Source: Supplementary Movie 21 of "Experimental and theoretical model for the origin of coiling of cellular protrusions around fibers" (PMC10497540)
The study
The authors combine a physical model of a membrane spreading on a fibre with 3D live imaging of C2C12 mouse myoblasts on suspended polystyrene fibres of different thickness and cross-section, and ask how the leading edges of protrusions move on them.

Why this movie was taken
It belongs to a group (Movies 19-23) comparing membrane ruffles on round fibres (200, 1500 or 3000 nm diameter) and on flat ribbons (flattened 200 nm fibres, about 600 nm wide and 50 nm thick). The caption does not say which fibre is used here. The cells express a GFP actin label (apparently the white/grey signal); the fibre is coated with rhodamine fibronectin (apparently cyan). Imaging is dual-view light-sheet microscopy, probably displayed as a projection of the fused volume. Coloured dots and lines are overlays, probably from manual tracking of ruffles; they are not fluorescence. Single panel, 120 frames; the clock runs from 00:00 to 02:58, read as min:s, so about 1.5 s per frame. Scale bar 5 µm.

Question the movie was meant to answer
How do the ruffles at the edge of the protrusion move relative to the fibre over time?

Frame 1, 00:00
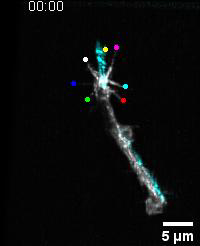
A C2C12 myoblast has extended a thin, actin-rich protrusion along a suspended fibre coated with fibronectin. Integrins normally grip such a coating while branched and bundled actin polymerises against the membrane, and myosin II and retrograde flow pull it back. On a fibre the front has little surface to spread on, so membrane that fails to adhere can lift off as ruffles or fins. In other work, cells on suspended fibres begin with protrusions that coil around the fibre axis (PMC9982589). The experiment asks whether these structures merely extend and retract, or also sweep around the axis, and how fibre shape affects this.

At the start, the protrusion's tip is active: GFP-actin concentrates where it meets the fibre, and spikes a few micrometres long radiate from there on several sides, reaching away from the substrate. They could be filopodia or the ribs and folded edges of thin ruffles; projection makes these hard to separate. Seven points are tracked, a few where actin is barely detectable, probably on faint, thin extensions. Fibronectin beyond the tip carries little actin, so that stretch looks uncolonised. Behind the tip the shaft is slender, with a looped ruffle partway along and a cup-like sheet at the far end, so ruffling is not confined to the tip. The fibronectin stretches at the two ends differ in direction by about 25°, so one fibre may be kinked or the cell may span two, and the viewing angle is not stated. One frame cannot show whether anything rotates, or the fibre type.

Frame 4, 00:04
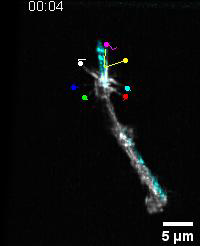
The tip's spikes are swinging about their bases while the protrusion itself stays put. Within about 4 s, the forward spike on one side closes from an oblique angle until it lies nearly parallel to the fibre, its tip moving about 1.7 µm, while the spike on the opposite side leans outward. This shared direction would fit sweeping around the fibre axis, but independent pivoting could look the same in projection. Actin flow or myosin II pulling at the spike bases could drive it; fibronectin capture might also draw the first spike in, though overlap does not prove adhesion.

The faint, low-lying extensions barely move, and one side spike loses actin along its outer part, perhaps retracting or tilting in depth. One tracked point runs back along the fibre, then jumps over 3 µm without clear actin, so I would not call that a swing.

The mid-shaft ruffle loses its open loop and becomes compact, probably folding against the shaft.

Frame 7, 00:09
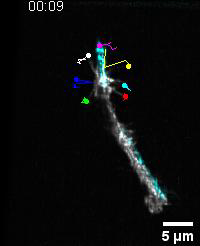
The tip is remodelling ruffles on both sides of the fibre: the spike that had closed against it now moves onto it, while the one opposite is partly replaced. The closed spike turns by roughly 15°, from the fibre's near edge onto its axis, where thin actin lies over the fibronectin, and its tracked point moves about 1 µm the same way. This is the start of a crossing, though passing in front of the fibre and behind it look alike in projection.

The oblique spike that had leaned outward becomes two limbs within about 1.5 s; the outer limb then fades while the steeper one persists, ending nearly parallel to the fibre and in line with the lateral edge of the tip. The roughly 1.9 µm shift of its tracked point is therefore not a clean rotation. The limbs may be two ribs of one sheet folding toward the fibre, or a filopodium retracting beside a new one.

The two spikes now approach each other, so they do not share one direction of turning. On the closed spike's original side, the side spike that had dimmed is again visible along its outer length, so tilting or brief regrowth fits better than lasting retraction. The protrusion does not advance.

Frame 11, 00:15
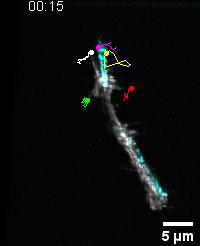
The tip keeps folding and re-aiming its extensions without advancing, and thin actin stays over the fibre where one spike had moved onto it. That rib shifts by a further few degrees toward the far side by 00:15, so the crossing continues slowly.

On the side it came from, the upper of the two side spikes shortens and curls into stubs at its base within about 5 s. Loss of actin support with retrograde flow could do this, as could a sheet folding down. Its lower neighbour holds a backward slant until about 00:12, then swings within some 3 s until it stands nearly perpendicular to the fibre, its tip moving about 1.3 µm. Most of that shift lies along the fibre. If the fibre lies in the image plane, rotation about its axis would leave axial position unchanged, so this swing is at least partly a pivot at the base, unless tracking switched between spikes where they came close.

Across the fibre, the forward spike briefly blurs into two limbs, then returns straight and closer to the fibre. That could be sweeping around it or simply leaning in.

Two tracked points, one vanishing and one returning to the fibre, have too little actin beneath them to interpret. At the far end, the cup-like sheet draws in toward the shaft.

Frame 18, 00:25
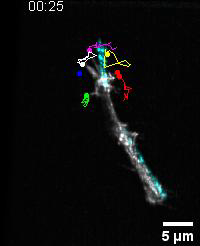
One of the tip's actin ribs completes a passage across the fibre, meets the spike on the far side, and the two then spring open together, without the tip advancing. Thin actin over the fibre shifts steadily toward its far edge from 00:16 and merges at about 00:22 with the forward spike, which has closed until it lies alongside the fibre. Counted from the start, this rib has turned about 50° in some 21 s. Within 3 s the spike's end then bends outward by nearly 3 µm, leaving a thick, shorter outer limb and a faint limb nearer the fibre.

The faint limb is probably the rib that crossed, since a tracked point has passed over the fibre's distal end with it. That fits part of a sweep around the axis, though a rib pivoting just above or below a thin fibre would look the same. The outward splay of the merged pair could also be a ruffle unfolding or turning face-on.

On the side the rib left, the long side spike stands nearly perpendicular until 00:22, then fades and shortens. Its tracked point ends beside a shorter, forward-pointing stub, so that apparent swing is probably partly a switch between structures.

The mid-shaft spikes converge into a bright, fin-like ruffle, and the far-end sheet draws in by about 1 µm, consistent with retraction or folding.

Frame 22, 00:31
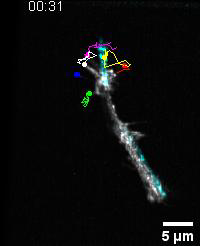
The ruffle that had splayed at the tip becomes dominated by one spike, which leans farther from the fibre, again without the tip advancing. Its outer limb thins, straightens and tilts outward by roughly 15°, its end barely moving, while the faint inner limb dims but does not disappear. A sheet turning edge-on would fit this, as would one actin rib outlasting the other.

Across the fibre, the forward-pointing stub stays short and becomes two bright-ended knobs, probably a folded ruffle edge or retracting filopodia. One track ends at this stub and another starts farther out, where no clear actin is seen, so their sequence does not show a continuous sweep. The low side spike dims and its point moves about 0.6 µm inward, consistent with retraction or tilting.

The mid-shaft is extending: its fin opens into a pointed ruffle reaching about 1 µm farther out, a speed actin polymerisation could support. A filopodium-like thread beside it becomes clear, but was already faintly visible at 00:27, so it may have tilted into view.

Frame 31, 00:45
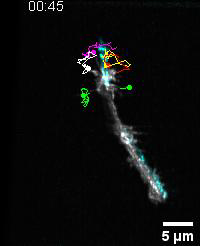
The tip's main actin spike keeps swinging away from the fibre's front, then collapses, while the faint rib beside it turns the opposite way. The main spike pivots backward by about 25° until it stands nearly perpendicular to the fibre at 00:42, then shortens to a stub within 3 s, consistent with lost actin support and retrograde flow, or tilting in depth. The fainter rib leans in meanwhile and reaches the fibre's edge by 00:45, with its tracked point moving the same way, so these ribs do not rotate as one rigid sheet.

Across the fibre, the knobbed ruffle folds into a bright edge parallel to the fibre around 00:39, then breaks into tufts. Thin, filopodium-like processes appear low on both sides; the newly tracked one's point moves outward about 1.5 µm in 3 s, faster than filopodia usually grow, so it is probably also tilting into view. Two other points move onto the fibre without clear actin beneath them, so those do not show a crossing.

The mid-shaft ruffle splays into several threads, then mostly draws in around a compact loop, while the far-end sheet reopens into a cup. The tip still does not advance.

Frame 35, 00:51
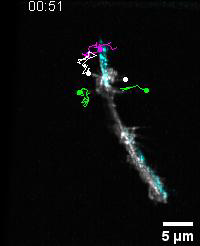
A thin actin rib moves over the fibre from the side where the main spike collapsed, while a rounded ruffle opens across the fibre. The rib had reached the fibre's edge; from 00:45 to 00:51 it turns closer to the fibre's direction and lies over the fibronectin, with its tracked point carried onto the axis at its distal end. Its continuous, narrow line makes this a real structure changing direction, though whether it lies in front of the fibre or behind cannot be told.

Across the fibre, the bright tufts gather into a knob by 00:46, which opens by 00:48 into a rounded, mottled patch about 1.5 µm across that persists to 00:51. A folded sheet opening face-on would fit, as would fresh branched-actin growth. The collapsed spike stays a short stub on its own side: it first steepens toward the fibre, then leans out and backward, its point shifting about 0.8 µm, almost wholly along the fibre, so this is a pivot at the base.

The low filopodium-like process has its point jump inward over 1 µm, then outward over 2 µm in successive frames. Polymerisation is unlikely to do that, so tilting or uncertain tracking of a faint end is likelier. At mid-shaft, the upper thread becomes longer and straighter, while the tip still does not advance.

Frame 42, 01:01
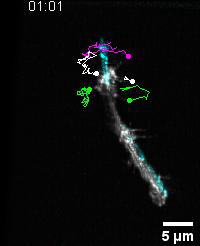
One of the tip's actin ribs sweeps across the fibre and emerges on the other side, the clearest crossing so far. A narrow rib lies along the fibre's axis from 00:52 to 00:55, leads up to the tracked point, and then emerges as a slim spike leaning outward until 01:01, fading as it goes. From one flank at 00:42 to the other at 01:01 it turns about 70° in some 19 s, close to 4° per second, and its tracked point ends about 4.8 µm from where it was at 00:51. Actin thus accompanies the crossing, opposite in projected direction to the earlier one. That could be a reversal, or a circuit returning round the other face; a short handover to a new rib at about 00:57 cannot be excluded. Filopodia in other cells rotate by twisting their actin core, with myosin V and X involved (PMC8960877); something similar could help here, but no motor is seen.

On the side the rib reaches, the rounded ruffle contracts to a bright loop by 00:54, probably as its sheet folds, and the emerging spike joins it at the base. Opposite, the short side spike draws in by about 1.3 µm. The low process beyond the ruffle slants backward, then fades to knobs; its point jumps nearly 3 µm in 1.5 s, too fast for ordinary disassembly.

Along the shaft, a second thread sharpens beside the mid-shaft ruffle and another appears near the far end, where the cup becomes rounder. The tip does not advance.

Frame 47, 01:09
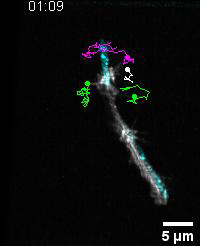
Having crossed the fibre, the tip's forward spike pauses on the side where it emerged. It stays at roughly 40–50° from the fibre, and its point wavers inward and outward but ends only about 0.3 µm from where it was at 01:01, while a faint actin streak beneath it becomes clearer and broader by 01:09. That fits a ruffle rib reopening, turning in depth or gaining actin. The lower point on this side shifts forward by about 2 µm, ending close to this spike; with little actin beneath it, ribs drawing together and a tracking switch are both possible.

Across the fibre, the shortened side spike is no longer tracked by 01:04, probably having merged into the ruffle. The process below it becomes a thin, straight, filopodium-like spike, its end moving forward about 1 µm, largely a pivot along the fibre.

At mid-shaft, the near-parallel threads fan out, one pointing forward and another slanting back, so they move independently. The far-end cup narrows into a folded sheet. The tip still does not advance.

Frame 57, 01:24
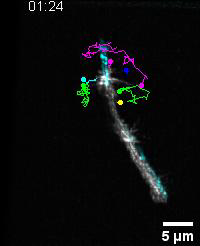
The rib that crossed the fibre resumes its turn in the same sense, condensing into the tip's clearest actin spike so far as it swings backward. From lying oblique at 01:09, it stands almost perpendicular to the fibre by 01:19, bright for about 4 µm and fainter beyond. A sheet turning edge-on would sharpen it this way, as would two ribs zipping together; the neighbouring point draws close by 01:16 and is then no longer tracked. By 01:24 the spike is fainter and curved, with its outer part trailing toward the shaft, so it is flexible enough to bend, perhaps pulled by retrograde flow at its base. Its tracked point travels about 5 µm, mostly along the fibre, so if the fibre lies in the image plane this part of the turn is chiefly a pivot at the base rather than movement around the axis.

Behind it, the mottled ruffle around the shaft folds in and largely disappears. Across the fibre, the thin side spike slants back and fades; a new track moves outward there over little actin. The mid-shaft threads remain short and keep rearranging, while the tip still does not advance.

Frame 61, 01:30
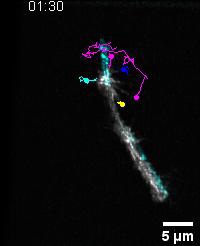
The tip's long actin spike keeps swinging back toward the shaft, then opens into several ribs, which suggests it was a ribbed ruffle seen edge-on rather than a single filopodium. It pivots backward by about 20°, its tracked end moving roughly 2 µm in uneven steps, mostly along the fibre, so this still looks like a pivot at the base rather than coiling. The spike that was curved at 01:24 is straight again by 01:27, consistent with a flexible but elastic actin bundle springing back. By 01:30 two or three faint, shorter ribs fan out where it stood; a sheet turning face-on would do this, as would a bundle unzipping or neighbouring ribs growing as it disassembles.

A faint forward stub also appears near the tip. Across the fibre, two tracks end or waver with little actin beneath them. At mid-shaft, fine threads emerge on the side that had been quieter, then give way to a mottled ruffle by 01:30. The tip still does not advance.

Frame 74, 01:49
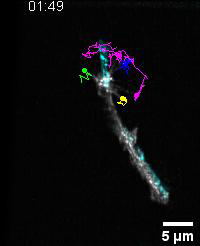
The tip's actin ribs reassemble into one spike, swing forward, then fall back, so this ruffle rocks about its base instead of circling the fibre steadily. Between 01:33 and 01:43 the tracked end moves forward about 2.5 µm while the fan of ribs gives way to a long, straight spike nearly perpendicular to the fibre. Within 3 s the point drops back almost 2 µm, and by 01:49 shorter, backward-slanting ribs dominate again. A ribbed sheet turning edge-on and then face-on fits this, though the point may have switched ribs. A faint forward process also becomes visible.

Across the fibre, ribs brighten and one points forward by 01:49; a new track there moves forward about 2 µm, mostly along the fibre.

At mid-shaft, the mottled ruffle flattens on one side while a pointed, sheet-like fin opens on the other from 01:43. That could be sweeping around the shaft, but threads already stood on the fin's side, so local protrusion is as likely. The tip still does not advance.

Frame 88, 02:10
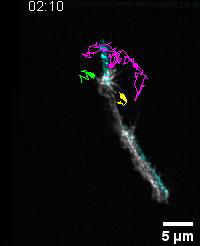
The tip's ruffle swings forward again, but its actin ribs spread apart instead of turning together. From 01:49 to 02:03, one thin rib goes from slanting back, through perpendicular, to pointing obliquely forward. Its tracked point moves about 5 µm, mostly along the fibre, so this is again chiefly a pivot at the base. By 02:00 a brighter rib lies just behind it, and by 02:03 that rib angles backward while the first angles forward. A sheet unfolding or a bundle unzipping would give this splaying; rigid rotation around the fibre would not. The swing then stalls, and by 02:10 the ribs are short and faint, from lost actin, retrograde flow or tilting in depth, leaving the track beyond visible actin.

Near the fibre, a bright knob becomes a short forward stub. Across the fibre, the tracked point draws in about 1.5 µm, consistent with retraction.

The mid-shaft fin narrows into a faint, filopodium-like thread 3–4 µm long, so it was probably a rib-supported sheet now folded or seen edge-on. The tip still does not advance.

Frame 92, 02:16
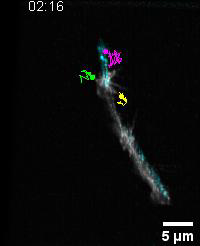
The ruffle at the tip gathers in its long forward rib, so the forward swing ends in folding or retraction rather than a sweep around the fibre. At 02:12 a thin actin rib again reaches nearly to its tracked point. So the earlier gap between track and actin was probably a dim or tilted rib, not a lost one. By 02:15 only a short, blunt stub remains beside the fibre; the point has drawn in about 3 µm and is then no longer tracked. Faster than most actin disassembly, this fits a rib folding into its sheet or tilting in depth, perhaps aided by retrograde flow. The backward-slanting rib stays out meanwhile, so neighbouring ribs behave independently.

The other point on this side moves about 2.5 µm forward to the fibre's edge without clear actin beneath it. The side points beyond barely move.

The mid-shaft thread stands slightly closer to the shaft, and a faint filopodium-like thread shows near the far end from 02:13. The tip does not advance.

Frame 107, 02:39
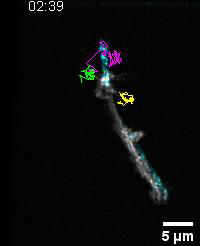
The mid-shaft is building the largest ruffle of this interval, while the tip reopens its folded one, still without advancing. The thin mid-shaft thread fades by 02:24 as a short, ragged ruffle grows at its base. By 02:36 this is a broad, actin-rich fin, reaching about 2.5 µm from the shaft at 02:39. A rib widening into a sheet as branched actin fills it would fit, as would a folded sheet turning face-on.

At the tip, the stub first becomes a small rounded ruffle, then by 02:31 splays into thin ribs. One stands nearly perpendicular to the fibre by 02:39, about 3 µm long, while the backward-slanting rib shortens. Just behind, a loop of actin persists on the opposite side, probably a sheet's folded rim.

One track passes from the fibre's axis to the opposite side after 02:31, as coiling would require. That leg is a single 1.5 s jump of about 3.5 µm with no clear actin beneath it, unlike the earlier crossings, and it ends beside another tracked point, so a tracking switch is likely. A faint process shows briefly on that side at 02:33.

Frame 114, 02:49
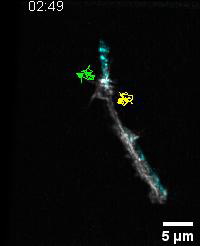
The ruffle just behind the tip unfolds and drives out a new actin-rich point, while the ribs across the fibre collapse. From about 02:42, the folded loop opens into a triangular fin. By 02:49 a thin spike about 2.5 µm long trails outward and back from its corner. Bundled actin pushing from a sheet's edge would do this, but the speed exceeds typical filopodial growth, so folding of the sheet into a rib, or tilting into view, probably contributes.

Meanwhile the near-perpendicular ribs dim and shorten to stubs of roughly 1 µm, by retraction or tilting. Despite the coincidence, this is not a clear sweep around the fibre: the loop was already on its side, farther back. The point that had crossed stays on that side, drawing slightly toward the shaft until tracking ends after 02:48, so it shows no continued circling.

The mid-shaft fin sharpens, then draws in by about 1 µm. The tip still does not advance.

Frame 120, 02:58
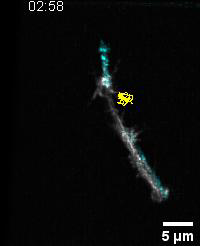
The tip sends out a thin forward actin thread while the fin behind it tightens, so the protrusion ends the movie still remodelling without advancing. The thread first shows faintly at 02:52, on the side where the ribs had collapsed, and is about 3 µm long by 02:55. It then leans away from the fibre and dims. A filopodium or ruffle rib tilting into view fits best, since growth alone would have to be unusually fast.

Opposite it, the triangular loop closes into a narrower forked structure, probably its sheet folding, while its trailing spike persists. The forward point on that side moves about 2 µm toward the fibre before tracking ends, again over little actin. The other point only wanders locally. At mid-shaft, the pointed fin splays into several short ribs.

Across these three minutes, the ruffles repeatedly fold, reopen and pivot in both directions. Actin ribs passed over the fibre twice, in opposite projected directions, so partial sweeping around it probably occurs, but this projection shows no repeated circling one way.

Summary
A C2C12 protrusion rests on a fibronectin-coated fibre while its actin cortex keeps building, folding and reopening ruffles. Polymerisation, retrograde flow, myosin pulling and membrane folding probably all contribute, but none was measured. At 00:00 actin-rich spikes radiate from the tip.

One spike closes against the fibre by 00:04, passes across it by about 00:22 and merges with the spike on the far side, before both splay open. The main spike there collapses by 00:45. Across the fibre, a rounded ruffle opens by 00:48. Meanwhile a thin rib sweeps back over the fibre, lying along its axis at about 00:52 and emerging on the ruffle's side by 01:01.

After a pause, this rib swings backward as a long spike and fans into ribs by 01:30, then the ruffle rocks forward and back until 02:10. Its forward rib folds or retracts by 02:15. Late on, a fin on the other side opens and sends out a spike (02:49). The mid-shaft makes threads and fins throughout, the broadest around 02:36–02:39. The tip does not advance.

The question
The movie answers this partly. Ruffles extend, retract, fold and pivot at their bases in both directions, and some also pass across the fibre. Actin accompanies two crossings: a turn of about 50° in 21 s ending near 00:22, and one of about 70° in 19 s, in the opposite projected direction, from 00:42 to 01:01. The second then continues the same way until 01:30. These fit partial sweeping around the axis. Ribs splay independently at 02:03, so they do not turn as one rigid sheet. A third track crosses after 02:31, but in one jump without visible actin, probably a tracking switch.

In projection, crossing and returning could be a full circuit or a reversal. I see no repeated circling one way. The viewing angle and fibre type are not stated; companion Movies 19, 20 and 22 appear to look down the fibre. If this view is oblique, some movement I read as lying along the fibre could be movement around it.

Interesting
1. *Ruffles cluster where fibronectin signal begins or ends.* The tip and mid-shaft ruffles flank a roughly 9 µm stretch with little fibronectin signal, and the far-end cup borders the other end. The two labelled stretches differ in direction by about 25°, so the shaft may bridge a gap between two fibres or follow one kinked, unevenly labelled fibre, with ruffling favoured where adhesion resumes. I am fairly sure of the pattern, unsure of the cause. Patterned fibronectin with paxillin imaging would test it.

2. *Spikes and sheets seem to interconvert within seconds.* A spike opens into ribs at 01:30, and a mid-shaft thread gives way to a fin by 02:39. They may be ribbed sheets folding. I am moderately confident. A membrane label and unprojected volumes, with Arp2/3 or fascin inhibition, would separate folding from assembly.

3. *Vigorous ruffling yields no advance.* Fibronectin lies ahead throughout, so weak adhesion or strong retrograde flow may stall the tip. The stall is clear over three minutes, the cause a guess. Actin speckle imaging with integrin activation or myosin inhibition would test it.

